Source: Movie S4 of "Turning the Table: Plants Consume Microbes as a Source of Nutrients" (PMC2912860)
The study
The authors expose roots of intact Arabidopsis and tomato plants to non-pathogenic, non-symbiotic microbes (E. coli Bl21 or baker's yeast) that make green fluorescent protein (GFP), and examine how roots and microbes interact.

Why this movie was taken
It is part of the microscopy used to locate the microbes relative to root tissue. Tomato plants in hydroponic culture were incubated overnight with GFP-expressing E. coli. Roots were washed, and pieces with high fluorescence were cut out and embedded in 3% agarose; coating was meant to avoid carrying bacteria from the surface during cutting. Hand-cut cross-sections were washed and viewed by confocal microscopy. Green is the GFP channel (488 nm excitation, 505–530 nm detection), reporting the bacteria; the grey image appears to be transmitted light. There is one panel of 12 frames, with no printed clock or scale bar. Frame interval is not given, and it is not stated whether the frames are successive times or focal depths.

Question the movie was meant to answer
Where in the root cross-section is the green signal found, relative to the root surface, the cells and the spaces between them?

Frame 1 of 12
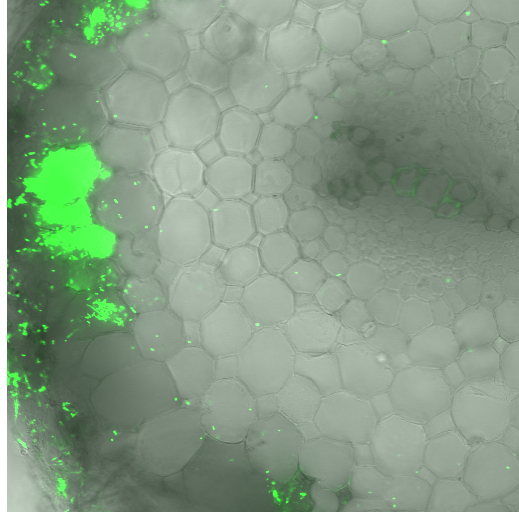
A tomato root in cross-section runs from the epidermis, which meets the water, through a cortex of large, vacuolated parenchyma cells to the stele, where xylem carries water upward. Cellulose walls normally keep bacteria out of the root cells, and E. coli is neither a pathogen nor a symbiont of this plant, so the experiment asks whether it stays on the surface, slips into the spaces between cells, or gets inside the cells.

After the overnight incubation, GFP-expressing bacteria are concentrated in the outermost tissue. Rod-sized individuals and small clusters line the root margin, while two or three dense masses abut the outer cortex. Their blunt, rounded inner edges and the thin dark seams between them suggest bacteria packed into neighbouring cell-sized compartments, though saturated GFP hides the walls, and enlarged gaps or collapsed surface cells would look similar. Another cluster sits deeper, at a junction between cortical cells.

Most cortical cells and their angular corner spaces are empty of signal. The sparse rods lying over them could be inside, or could have been smeared there by the blade despite the agarose. The faint outlines of the xylem vessels are probably lignin autofluorescence, since the signal follows the walls and shows no rods.

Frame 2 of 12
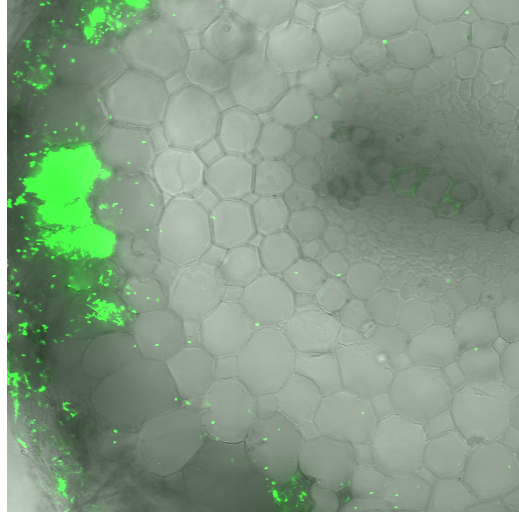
Loose E. coli are shifting slightly while the root tissue and the dense colonies hold still. In the cortical cell beside the largest masses, a few rods change position, angle or brightness, but several others stay almost where they were. In the cell above, two rods now show clearly where there was only faint signal, and a rod appears over a deeper cortical cell. The cell walls remain equally sharp, which favours successive times at one focal plane, although a small focal step could also swap rods in and out of view.

The moving rods are therefore probably suspended in liquid, in cell interiors or in water over the cut face, and the fixed ones stuck to wall or residue. BL21 strains are generally reported to lack working flagella, so Brownian jostling or gentle flow is likelier than swimming. Nothing here shows a bacterium crossing a wall, and the packed masses keep their outlines and the seams between them.

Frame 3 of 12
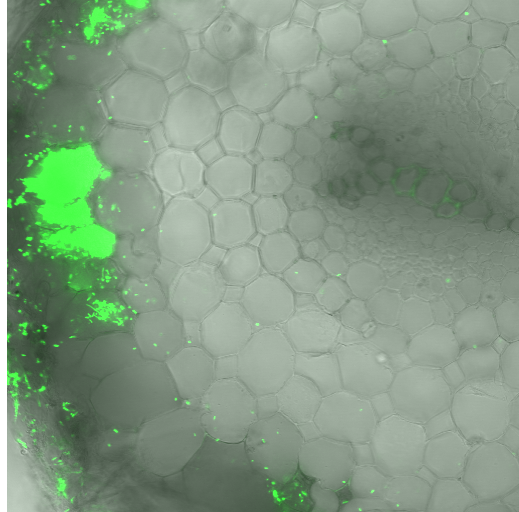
The loose E. coli keep jostling while the tissue and the dense colonies stay put. In the cortical cell beside the largest masses, the rods have regrouped, and those in a smaller cell nearby have rearranged. A rod now shows in the cell with the folded wall between them, while one of the two rods in the cell above has gone from view. A bacterium beside a cortical wall has not moved, so it is probably stuck there.

In the cell beside the masses, most rods shift slightly the same way, toward the cell with the folded wall, by about half a body length. Rods elsewhere share no direction and fixed rods do not move, so Brownian motion explains most of the change, perhaps with a slight local movement of fluid inside or over that one cell. Mobile rods need fluid, probably water filling cells opened by the blade or lying over them. Motion alone therefore cannot show that they entered living cells before cutting.

The packed masses keep their blunt inner edges and seams, as expected if neighbouring walls or dense packing hold them in place.

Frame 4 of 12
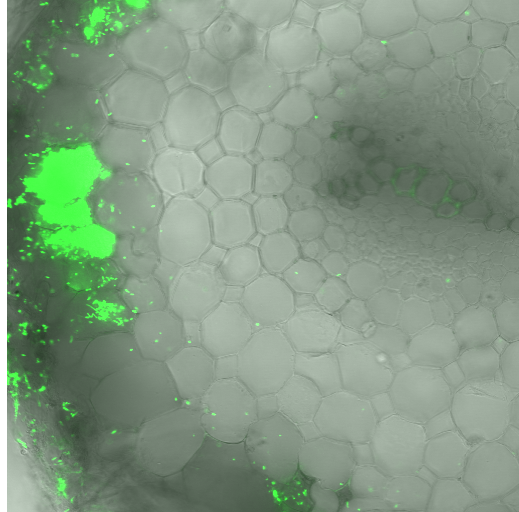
The dense E. coli colonies stay fixed at the outer cortex, while sparse rods keep moving, partly in depth. In the cortical cell beside the largest masses, a faint rod near the far wall brightens almost in place, while one near the lower edge dims where it was. A rod appears in the cell above, and one deeper in the cortex disappears. These rods change in opposite ways while bacteria fixed at several walls keep nearly the same brightness and cell outlines hold, so individual drift through the focal plane explains them better than a focal step.

One rod has sharpened in the angular space between the smaller cell and the larger cortical cell inward, where only a blurred trace lay before. It could be within that space or in water over the cut face. Most other corner spaces remain empty.

The thin fold inside a pale cortical cell also changes shape although the cell's walls do not. It is probably a loose membrane or wall flap swaying in fluid, which suggests that some of these cells are open or disturbed. No rod is seen crossing a wall.

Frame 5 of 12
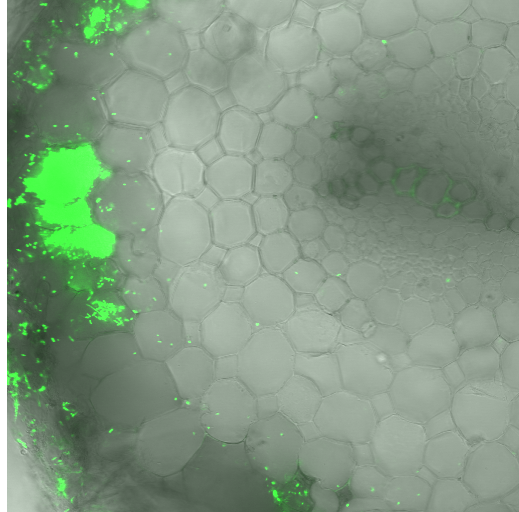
The root tissue and packed colonies hold their places while loose E. coli again change within the outlines of cortical cells. Beside the largest masses, the inner group of rods regroups and a previously dim rod near the lower edge brightens almost in place, while one at the far wall barely moves. In the cell above, two rods appear slightly displaced although the surrounding walls are not. A large cortical cell farther inward gains a bright rod close to where there was only a faint trace.

Brightening in place fits bacteria drifting vertically into focus, because rods fixed at walls keep nearly their former brightness. The sideways shifts against fixed walls fit the same wandering in fluid. Several rods beside walls persist and are probably attached.

The rod in the angular space beside the smaller cell stays sharp and shifts by less than a body length, so it is loose or only weakly held. Most other angular spaces still carry little signal, and no rod is seen crossing a wall.

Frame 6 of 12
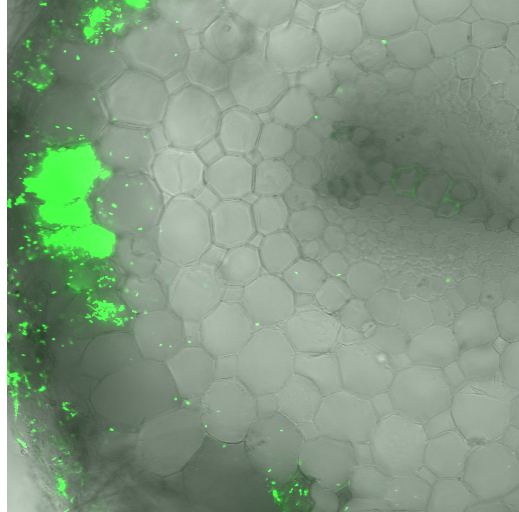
The E. coli split more clearly into two populations: rods over cell interiors shift, while rods at walls stay put. In the cortical cell beside the largest masses, the inner group spreads apart and two rods near the top shift by different amounts, yet one near the far wall hardly moves. The cell above gains a rod, and those in the smaller cell below rearrange. Farther inward, the bright rod noted in the last frame fades almost in place, probably by leaving the focal plane. Meanwhile, several bacteria at cortical walls hold their positions, as they did before.

Unequal shifts among neighbouring rods, with walls and the folded sheet almost unchanged, favour Brownian movement in fluid over a focal step alone. The movers remain within cell outlines, which hints at fluid-filled interiors, but cutting could have opened those cells and let bacteria in. The packed masses are unchanged, and the corner spaces between cortical cells remain mostly empty.

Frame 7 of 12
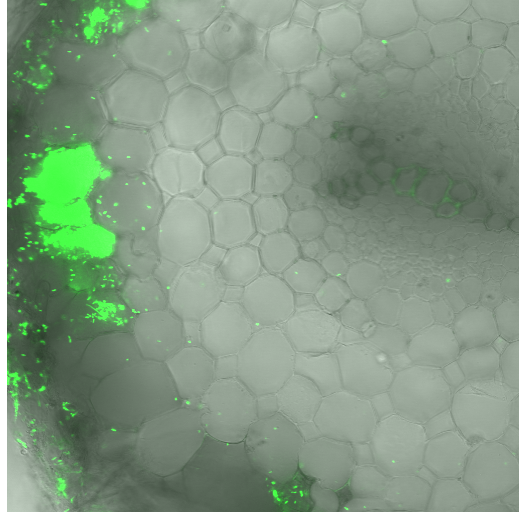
The loose E. coli keep jiggling in place: in the cortical cell beside the largest masses, most rods shift by about a body length or less in different directions. Two near the far side brighten and another appears among the inner group. In the cell above, the rod gained last time stays, as does the central one, while the rod near the cell's outer corner nearly fades; rods in the smaller cell below dim. Walls, wall-side rods and packed masses hold, so Brownian wobble in fluid, including drift in depth, still fits best.

One change differs in place. A bright rod now sits where the smaller cell's wall meets the larger cortical cell inward, in line with the angular space between them, where there was only a faint blur. It probably came into focus from just above or below. It could lie in the intercellular space or in water over the cut face; this plane cannot say which, and its path there was not seen. Most other corner spaces remain empty.

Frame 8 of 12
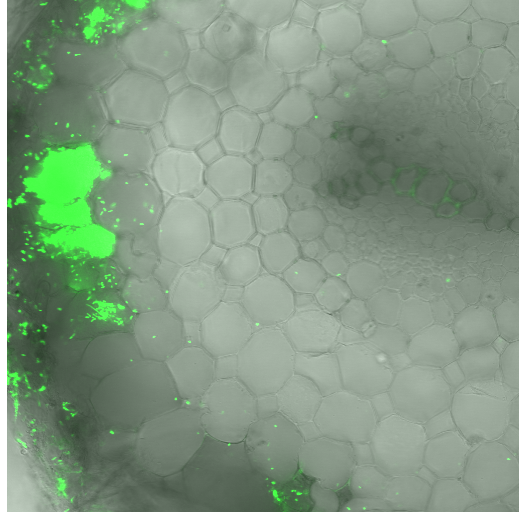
The loose E. coli keep wobbling inside the cell outlines, and the two populations remain separate. In the cortical cell beside the largest masses, an inner rod blurs almost in place while two bacteria, one sharp and one blurred, now lie near the far wall where one was clear before; nearby rods shift in unrelated directions. This fits Brownian motion in fluid, including depth.

An unlabelled pale patch now shows clearly just inside one inner cortical cell, although that cell's walls and a bacterium fixed nearby do not change. Something local, perhaps cell contents or a membrane shifting in the fluid, probably came into view there, because a focal step would alter the surroundings too.

The bacterium beside the angular space has persisted but slid about a body length along that junction. It is therefore not firmly attached, and probably sits in a film of fluid, either within the space or over the cut face. Rods at several deeper walls hold exactly, as attached ones would. The packed masses and their seams are unchanged, and no bacterium is seen crossing a wall.

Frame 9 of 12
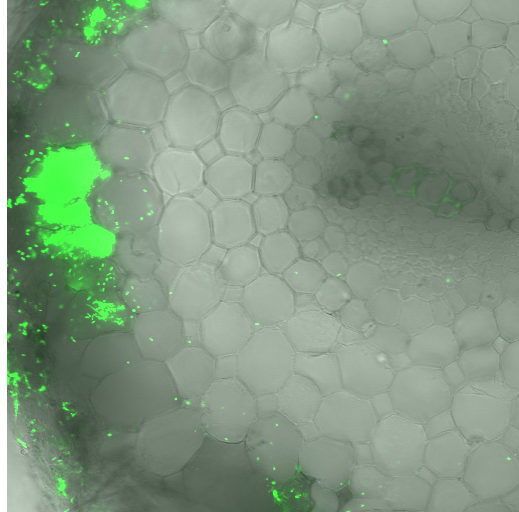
The loose E. coli keep rearranging in the outer cortex while the root's walls hold, and the clearest bacterial change is in the smaller cell just inside the colonies. Several sharp rods now lie over its colony-facing half, where there was mostly faint signal. They could have drifted into the focal plane or come from the nearby cluster; no path between the two is visible.

In the cell beside the largest masses, the rods have shifted unequally, but most still lie toward its edge, leaving the middle nearly empty. Possible explanations are a thin layer of fluid or cytoplasm around a vacuole, weak sticking to the wall, or the cell's curved depth, and this plane cannot separate them.

Deeper in, the fold inside the pale cortical cell shortens and tips to one side while its lower end and the cell's walls stay put. A loose membrane or wall flap pushed by fluid would do this, so the blade or earlier damage has probably opened that cell.

The bacterium at the angular junction has moved about another body length, so it remains loose. A deeper rod changes from a dot to a short bar almost in place, as a tethered rod tilting would. The packed masses are unchanged, and no wall crossing is seen.

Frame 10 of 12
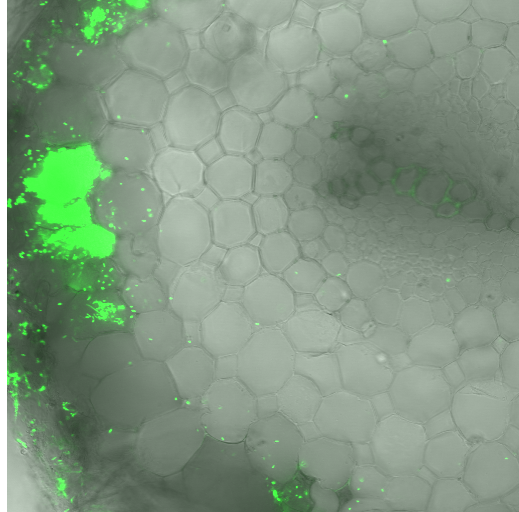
The loose E. coli remain mobile but confined, and the root's walls give them fixed reference points. In the cell beside the largest masses, rods along the far side shift by a body length or less in different directions, and a brighter spot appears near the lower edge. In the smaller cell, two rods stay near the upper wall while others blur. A few bacteria stay at the wall facing the nearby colony; one of them has held there since the start, so it is probably attached. That wall is too indistinct there to tell inside from outside.

The bacterium at the angular junction slides about another body length along the neighbouring cell's edge, so it is probably loose in a fluid film. Near the stele, a blurred bacterium sharpens almost in place while other deep ones hold position and brightness. That selective change favours individual vertical drift over a focal step. It also shows a bacterium deep in the section, but not how it arrived; carry-over by the blade remains possible. The fold in the pale cortical cell leans further, as a flap loose in fluid would. The packed masses are unchanged.

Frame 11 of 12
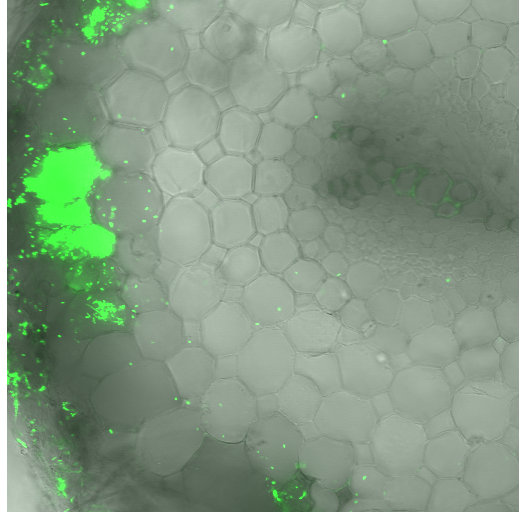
The loose E. coli keep diffusing in fluid. In the cell beside the largest masses, two rods that lay together near the far wall have separated, one now close to the wall, while a neighbour barely moves. Another rod higher up shifts about one and a half body lengths. These unequal steps again fit Brownian motion better than flow.

Deeper in the cortex, a bright rod appears over the interior of a large cell that looked empty there, while a bacterium at that cell's wall stays sharp and still. Elsewhere the rod over a cortical cell fades to a trace. The newcomer therefore probably drifted vertically into focus, from within an opened cell or from water above it; no sideways entry is visible.

The bacterium at the angular junction continues the same way along it by more than a body length, but also moves sideways, from the larger cell's edge onto the wall line of the smaller cell. A bacterium cannot lie within an intact wall, so it is probably in water over the cut face, or seen above a sloping wall, rather than enclosed in the intercellular space. The packed masses remain unchanged.

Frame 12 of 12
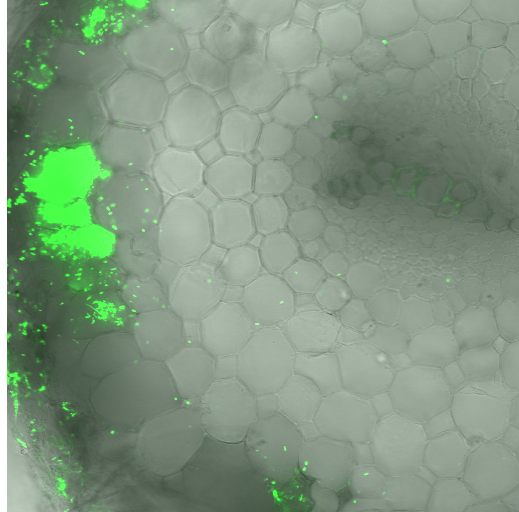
The loose E. coli keep diffusing, and opposite focus changes deeper in the root support vertical drift of individual bacteria. In a pale cortical cell, a faint defocused ring contracts into a sharp spot, and two sharp rods replace a blur at the inner tip of the space holding the deeper cluster, while near the stele a bright bacterium blurs almost in place. Its neighbour stays sharp and the cell walls barely change, so a focal step explains this less well. In the cell beside the largest masses, rods near the far wall shift unequally while the one just outside it holds. The bacterium at the angular junction moves another body length, to the smaller cell's corner and just within its wall line; water over the cut face would allow that without any crossing of the wall.

Over the movie, about 95% of the strongly GFP-bright area stays in the outermost tissue, mostly in packed, cell-sized masses, with mobile rods over nearby cells and others fixed at walls; most spaces between cells remain largely empty. The masses are probably inside surface-tissue compartments. The movie does not show how the bacteria got there, whether those cells were alive, or whether the blade carried in the scattered rods.

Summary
The tomato root meets the water with its epidermis, and walled, vacuolated cortical cells separate that surface from the stele. After the overnight incubation, GFP-expressing E. coli are concentrated in the outermost tissue, which holds about 95% of the strongly bright area in frames 1 and 12. They line the margin and fill two or three dense, blunt-edged masses against the outer cortex, which keep their inner outlines and seams throughout. Walls or tight packing probably hold them in place.

The sparse bacteria form two populations. Rods over cells beside the masses shift by about a body length or less per frame, unequally and with little net direction, which fits Brownian motion; BL21 lacks a working flagellar apparatus (PMC3738542). Other rods stay at cortical walls, probably attached. One bacterium is sharp in an angular space in frames 4 and 5. Another comes into focus there in frame 7, moves about five body lengths along the junction by frame 12, and lies over the smaller cell's wall line in frame 11. Fixed rods and walls change little while single rods brighten or blur, so these are probably successive times with rods drifting in depth. Inside a pale cortical cell, a loose fold tips over in frames 9–12, a sign of fluid movement in a disturbed or opened cell. The interval is unknown, so no speeds can be given. No bacterium is shown passing through an intact wall.

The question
The movie answers this partly. All frames show most of the bacterial signal at the root margin and in the outermost tissue. The seams and rounded inner edges of the masses suggest bacteria packed inside cell-sized compartments. A companion movie of a tomato root in surface view supports this: packed rods fill elongated, straight-sided compartments separated by narrow dark gaps. Here saturated GFP hides the walls, so enlarged gaps or collapsed cells are not excluded. Scattered rods lie over cortical cells and at walls, some near the stele. Most angular spaces are empty; the exceptions are a cluster in a wide, dark space between deeper cortical cells (all frames), rods at the smaller space beside it in some frames, and the bacteria at the angular junction described above. The last of these passes over a wall line, so it probably lies in water over the cut face and is poor evidence for bacteria inside that space. One plane cannot separate inside from above, and the blade may have carried rods inward.

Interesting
First, mobile rods in the cell beside the masses lie mostly toward its edge in all frames; on the side away from the masses, none of 64 detections is in the central third of the radius, against about 7 expected if spread evenly. Repeated sightings of the same rods make this less independent than it sounds. A vacuole could confine them to a peripheral layer, they may stick weakly to the wall, or the cell's curved depth may matter. Confidence is moderate in the pattern, low in its cause; z-stacks with membrane and vacuole dyes would test this.

Second, the masses stop abruptly beside cells holding only a few rods, and just below them a rounded compartment carries a steady diffuse GFP haze. Bacteria may multiply within a few breached or dead cells that the intact walls of their neighbours contain; the haze could be a packed cell out of focus or GFP released from broken bacteria. Confidence is moderate that something bounds the masses, low on growth and on the haze. Mixing two differently labelled strains would separate growth from accumulation, viability dyes before cutting would show the cells' state, and a z-stack would resolve the haze.

Third, a cluster persists in a wide space between deeper cortical cells, with some rods fixed along one side and others moving. It could be a local route inward, such as a wound or lateral-root gap, a collapsed cell, or debris from cutting. In other work, GFP-tagged E. coli was reported in intercellular spaces of tomato root parenchyma (PMC9375544), so entry between cells is plausible. Confidence is low; imaging uncut cleared roots, and cutting clean roots with a contaminated blade, would tell.

